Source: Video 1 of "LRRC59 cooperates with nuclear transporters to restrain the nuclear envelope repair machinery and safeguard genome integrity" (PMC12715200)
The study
The authors use proximity proteomics and live imaging in cultured human cells to find proteins that work with the nuclear envelope (NE) repair machinery. They test what one of them, LRRC59, a transmembrane protein of the endoplasmic reticulum and inner nuclear membrane, does when the NE ruptures and when it reforms after division.

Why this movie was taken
It compares dividing RPE1 cells with and without LRRC59. Top row: control siRNA (siCon). Bottom row: siRNA against LRRC59 (siLRRC59 1). Left: LEMD2-APEX2-mCitrine (green), a tagged inner nuclear membrane protein. Right: the same signal overlaid with DNA (white, SPY-650 dye). For these mitosis assays, the methods describe arresting cells with STLC and imaging from wash-out, on a spinning disk confocal, every 2 min. The printed clock runs from -10 to 20 min; 0 is anaphase onset. Scale bar 10 µm.

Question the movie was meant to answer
Does depleting LRRC59 change where, when or how strongly LEMD2 appears as cells divide and the NE reforms?

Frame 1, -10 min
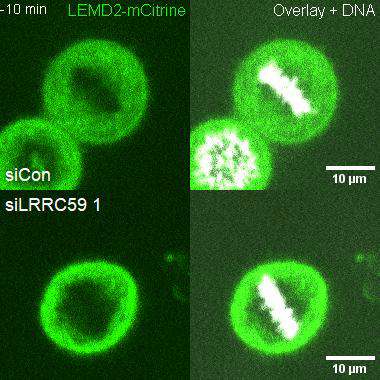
In an open mitosis the human cell takes apart its nuclear envelope, and inner nuclear membrane proteins such as LEMD2 disperse into the endoplasmic reticulum (ER). From other work, ER membranes return to the chromosomes in anaphase. LEMD2 binds the chromatin-coating protein BAF, gathers where spindle microtubules still pierce the new envelope, and recruits CHMP7 and ESCRT-III to seal those holes. The experiment asks whether LRRC59, which shares the ER and inner membrane, influences that return.

Both centred cells are now in metaphase, rounded up with their chromosomes aligned in a plate seen edge-on, so the STLC block on spindle bipolarity has evidently been overcome. LEMD2 occupies the cytoplasm, presumably in mitotic ER, and neither plate carries a LEMD2 rim; the spindle region is depleted, as expected if spindles exclude ER. The control's neighbour has chromosomes in a rosette with some LEMD2 at its centre, either a still-monopolar spindle or a plate seen end-on.

The LRRC59-depleted cell holds LEMD2 in a brighter peripheral band around a darker, somewhat wider cleared zone, while the control's is more even. Averaged over the section, LEMD2 differs by only about 10% between the two cells, so they differ in distribution rather than in expression. With one cell each, cell size or focal plane could still explain this as easily as LRRC59 loss. The informative comparison starts when chromatin becomes available for membrane binding, after anaphase onset.

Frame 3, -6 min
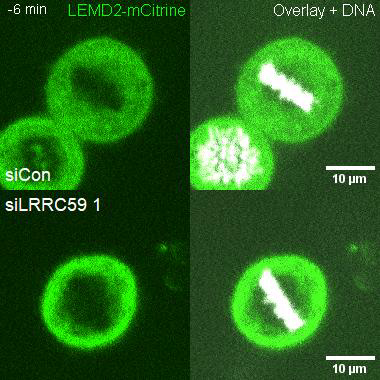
Both centred cells are still in metaphase, and their chromatin is not yet accepting nuclear membrane. Each keeps a single plate with no separated sisters, and LEMD2 remains in the surrounding cytoplasm with no rim or spot on the DNA. From other work, high Cdk1 activity and phosphorylation of BAF keep inner nuclear membrane proteins off chromosomes until anaphase. The lack of recruitment in either cell is therefore expected, and says nothing yet about LRRC59.

Both plates turn, the control's by about 10 degrees and the depleted cell's by about 4, probably as cortical dynein pulls on astral microtubules and rocks the spindle. Both also tighten by roughly a tenth in profile area, so chromosome alignment proceeds alike with and without LRRC59.

The depleted cell's peripheral LEMD2 band persists, making brief focus drift less likely. However, the control neighbour also shows a peripheral band around a cleared zone, so this pattern does not require LRRC59 loss. That neighbour keeps its rosette and central LEMD2, leaving its spindle geometry unresolved.

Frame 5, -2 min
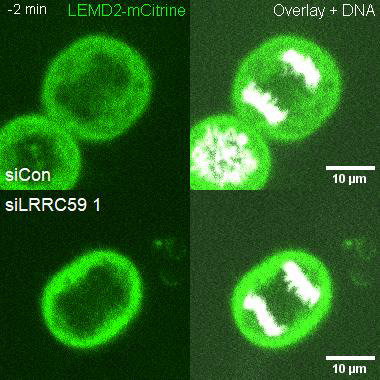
Both centred cells have entered anaphase in step. Sister chromatids already form two parallel, partly separated sets at -4 min, and by -2 min the sets are roughly 10 µm apart, so the spindle separates them at similar speed with or without LRRC59. From other work, APC/C triggers this by destroying securin and cyclin B: separase cuts cohesin, while falling Cdk1 activity begins to make chromatin competent for membrane. Visible separation precedes the printed zero, so that zero apparently marks a later anaphase stage; comparisons are safer timed from -4 min.

LEMD2 has not yet returned: neither cell shows a rim or spot on its chromosomes, suggesting that dephosphorylation and membrane contact lag behind segregation. The depleted cell lengthens along the spindle and flattens at one equatorial flank, possibly early furrowing, and its cleared zone stretches between the sets. The control's midzone keeps more diffuse LEMD2, consistent with their earlier difference. The control neighbour keeps its rosette, so it has not visibly entered anaphase.

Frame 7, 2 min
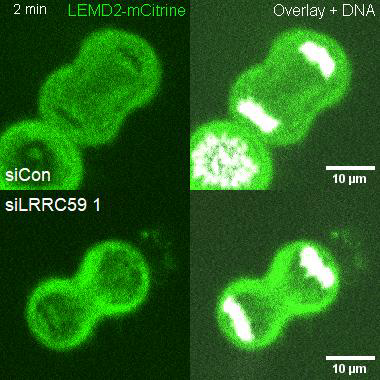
Both cells now run late anaphase and cytokinesis together, while LEMD2-bearing membrane closes in on the chromosomes. The sister sets move from about 10 µm apart to roughly 17 µm in the control and 20 µm in the depleted cell, and become smoother bars. This is probably spindle elongation plus chromosome compaction, so segregation does not visibly need LRRC59.

The depleted cell furrows first: its waist is already indented at 0 min and much narrower than the control's by 2 min, confirming the early furrowing suspected earlier. Its smaller size or a slightly earlier start could explain this. Constriction probably pushes its peripheral LEMD2-bearing ER into the midzone.

In the control, LEMD2 outlines each chromatin bar as a dark slit; in the depleted cell, faint LEMD2 lines border at least one set. This fits ER reaching the disc surfaces, but neither cell shows strong enrichment or a bright core spot, so LEMD2 concentration on chromatin has barely begun, if at all. The control neighbour remains in its rosette.

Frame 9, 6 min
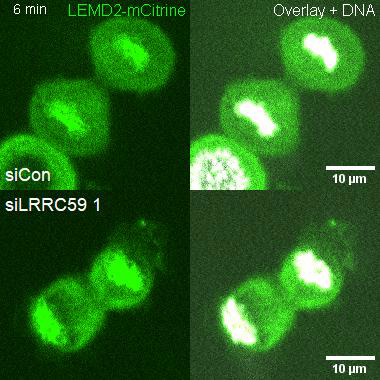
LEMD2 now moves from the ER onto chromatin, as the envelope begins to reform. Both cells start this between 2 and 4 min, so at 2-min sampling LRRC59 loss does not visibly delay the onset. Falling Cdk1 activity and dephosphorylated BAF probably make chromatin capture LEMD2 as it diffuses through connected ER, which would explain the speed and the dimming cytoplasm.

The first wave is about equally strong in both cells: at 4 min LEMD2 roughly doubles on the DNA with or without LRRC59, although both approach the display ceiling. Control LEMD2 lines both faces of each chromatin disc around a darker interior, while the depleted cell's is patchy on one disc and nearly continuous on the other.

The cells then diverge. By 6 min control LEMD2 has stopped rising and forms a centre-weighted patch, perhaps the core where microtubules persist. In the depleted cell it spreads over nearly the whole disc and the chromatin-associated total still grows by about a third. This suggests continued or less confined accumulation without LRRC59, but tilting discs (its DNA profile also broadens) probably contribute, and saturation hides any core.

The control's furrow catches up: both cells now appear as paired daughters.

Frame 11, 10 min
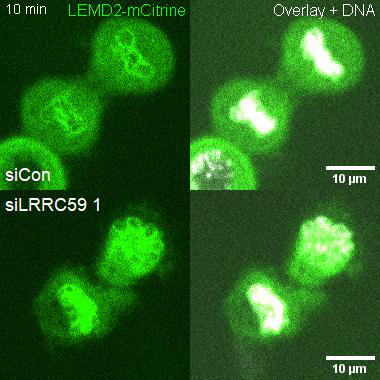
The control now disperses its concentrated LEMD2 while the depleted cell keeps it, so the main difference becomes one of persistence. By 8 min the control's central patches have thinned into fine, lobed rims around dark chromatin, sharper at 10 min. Its cytoplasmic LEMD2 does not rise meanwhile, so the protein has probably spread along the new envelope rather than returned to the ER. In other human cells CHMP7 is needed to dissolve LEM2 clusters at this stage [PMC8324300]; neither CHMP7 nor microtubules are labelled here.

In the depleted cell, LEMD2 still covers both chromatin masses, with only small dark gaps, and the cytoplasm around the edge-on daughter's chromatin is already dimmer than the control's. One daughter's chromatin becomes a broad disc, probably turned face-on, so a grazing section could look filled. Its sister remains bar-shaped and equally bright, so tilt alone no longer explains the excess. This fits LRRC59 limiting LEMD2 accumulation or promoting its dispersal.

A faint lobe bulges from one depleted daughter beside the cleavage site at 10 min, and the same daughter's chromatin shifts from the pole toward midcell, probably through cytokinetic blebbing and cytoplasmic flow.

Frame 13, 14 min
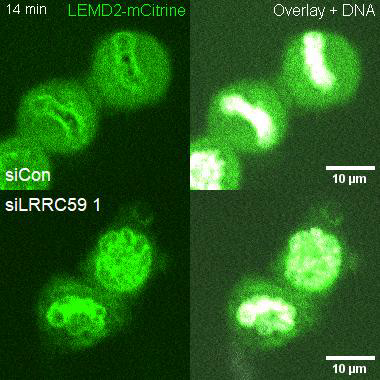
The control's envelope is maturing around the chromatin, while the depleted cell's LEMD2 only partly redistributes. Control LEMD2 goes from lobed rims to smoother paired lines along lengthening, curved chromatin by 14 min, probably as membrane-bounded lobes merge into one nuclear surface; much LEMD2 still fills the cytoplasm.

In the depleted cell, the face-on daughter's LEMD2 opens into a bright mesh around dark pockets, while its sister bends into an arc with ring-like lobes at its ends but an intensely filled middle. Membrane probably penetrates between or wraps chromosome lobes, so dispersal is slow or incomplete rather than absent. The cytoplasm is dimmer than the control's although chromatin is brighter. This argues against higher expression alone and suggests a shifted ER-to-chromatin balance without LRRC59, though one cell cannot establish it.

The control neighbour abruptly loses its cleared zone between 12 and 14 min as its visible profile shrinks and chromatin brightens; end-on anaphase or a changed focal plane could explain this.

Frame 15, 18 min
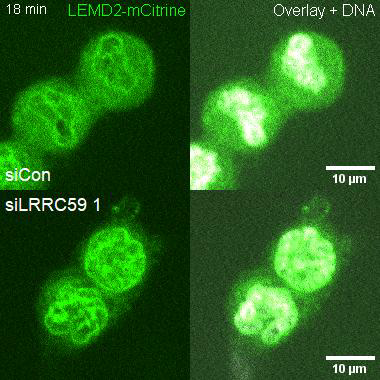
The daughters move further into nuclear rebuilding, and the two conditions still differ in both the amount and the arrangement of LEMD2. In the control, chromatin bars grow from about 54 to 70 µm² in section, widening at their broadest from roughly 4.5 to 6 µm, and lose DNA intensity, mostly between 16 and 18 min. This is probably decondensation plus nuclear growth through import and membrane addition, though a turning disc could contribute. Thin LEMD2 rims widen with the chromatin and show internal loops, probably envelope folds.

In the depleted cell, the rounder daughter keeps about the same size and its mesh. Its sister stays bar-like at 16 min, then shows a broad, lobed face by 18 min, too abruptly for growth alone, so it probably turned. Its filled middle resolves into LEMD2 rings and strands: dispersal continues, and the earlier fill partly reflected folds seen edge-on. Its chromatin-associated LEMD2 still outshines the control's over dimmer cytoplasm.

The control neighbour now gathers LEMD2 on chromatin, favouring end-on anaphase.

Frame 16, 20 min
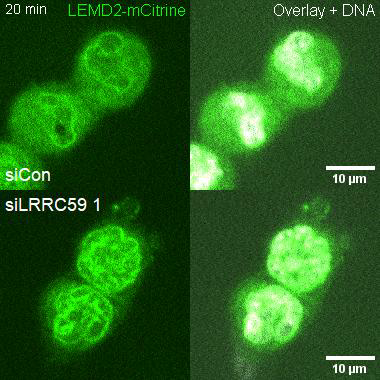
The daughters continue remodelling lobed chromatin, but none is yet a smooth, round nucleus. One control daughter's LEMD2 loops open into a broader outline, with its chromatin widening to roughly 8-9 µm at one end while its DNA dims; lobe merging, decondensation and nuclear growth probably contribute, although rotation could too. The other control daughter has a smoother rim on one side, but still a dark lobe and compact DNA, and its profile narrows slightly, so its nucleus is not finished.

In the depleted cell, the recently turned daughter keeps a deep notch between its lobes while its LEMD2 loops coarsen, and its sister's dense mesh barely changes. The movie therefore ends too early to say whether nuclear rounding depends on LRRC59. LEMD2 on chromatin remains about twice as bright as the nearby cytoplasm in the depleted cell, but only slightly brighter than it in the control.

Overall, this pair suggests that LRRC59 loss leaves the onset and first strength of LEMD2 recruitment unchanged but makes it continue longer and persist. The face-on view exaggerates the mesh, and one cell per condition cannot establish cause. Neither ESCRT-III nor envelope sealing is visible here, so the functional consequence remains untested.

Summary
In open mitosis, inner nuclear membrane proteins wait in the ER until chromatin can bind membrane again. From -10 to -6 min both cells hold metaphase plates, with LEMD2 in the cytoplasm at similar average strength and none visible on DNA. Sisters separate from -4 min, before the printed zero, and both cells furrow by 2 min, the depleted cell first. LEMD2 gathers on chromatin between 2 and 4 min, about equally in both, probably as Cdk1 activity falls and BAF is dephosphorylated. Control LEMD2 then stops rising, forms central patches at 6 min, and thins into lobed rims by 8-10 min, presumably as the transient core disperses. In the LRRC59-depleted cell it keeps accumulating over the discs, and the fill opens into rings and mesh only over 14-20 min. By 20 min chromatin in both cells has broadened, probably through decondensation and growth with some rotation, but remains lobed. ESCRT-III recruitment and hole sealing are known from other work and not visible here.

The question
Partly. When: recruitment starts between 2 and 4 min in both cells, so no delay is visible at 2-min sampling, but strong LEMD2 persists longer after depletion (8-20 min, fading slowly). How strongly: the first wave is equal at 4 min; afterwards chromatin LEMD2 is brighter in the depleted cell, and its cytoplasm becomes dimmer by about 10 min. Similar averages in metaphase argue against higher expression. Where: control LEMD2 resolves from a central patch to rims (6 to 10 min), while depleted LEMD2 covers most of the disc, then forms mesh (14, 20 min). The study's second mitosis movie agrees on timing and persistence: LEMD2 appears in both cells within the same 2-min interval, initially brighter in the control, then becomes a smooth rim there within about 12 min of sister separation, while bright internal strands remain after depletion more than an hour later. Disc tilt, saturation and few cells, with a single siRNA and no rescue, prevent a firm causal conclusion.

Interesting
1. The depleted cell's LEMD2 already sits in a peripheral band around a wide cleared zone at -10 min. LRRC59 loss might alter mitotic ER organisation before envelope assembly. Confidence is very low, because the control neighbour shows a similar band and the second movie's control also has a clear spindle zone. Image an independent ER marker in 3D across many metaphase cells, with siRNA-resistant LRRC59 rescue.

2. LEMD2 shifts from cytoplasm to chromatin more completely and stays longer after depletion (10-20 min). LRRC59 might restrain LEMD2 binding or promote its dispersal. In other human cells, CHMP7 loss also leaves LEM2 enriched at the reforming envelope [PMC8324300], so impaired CHMP7-dependent clearing is one candidate. Confidence is moderate for persistence, low for the mechanism. Measure whole-volume chromatin-to-ER ratios, photobleach LEMD2 to compare exchange, and follow CHMP7 at the same time.

3. Both conditions show LEMD2 loops within lobed chromatin, denser after depletion (20 min). Membrane may penetrate between chromosomes or fold over lobes, and extra LEMD2 might slow merging. Confidence is low, since face-on views exaggerate mesh, but in the second movie the depleted daughters keep internal strands long after the control's nuclei have smooth rims. Use correlative electron tomography, and follow nuclear shape and import into G1.

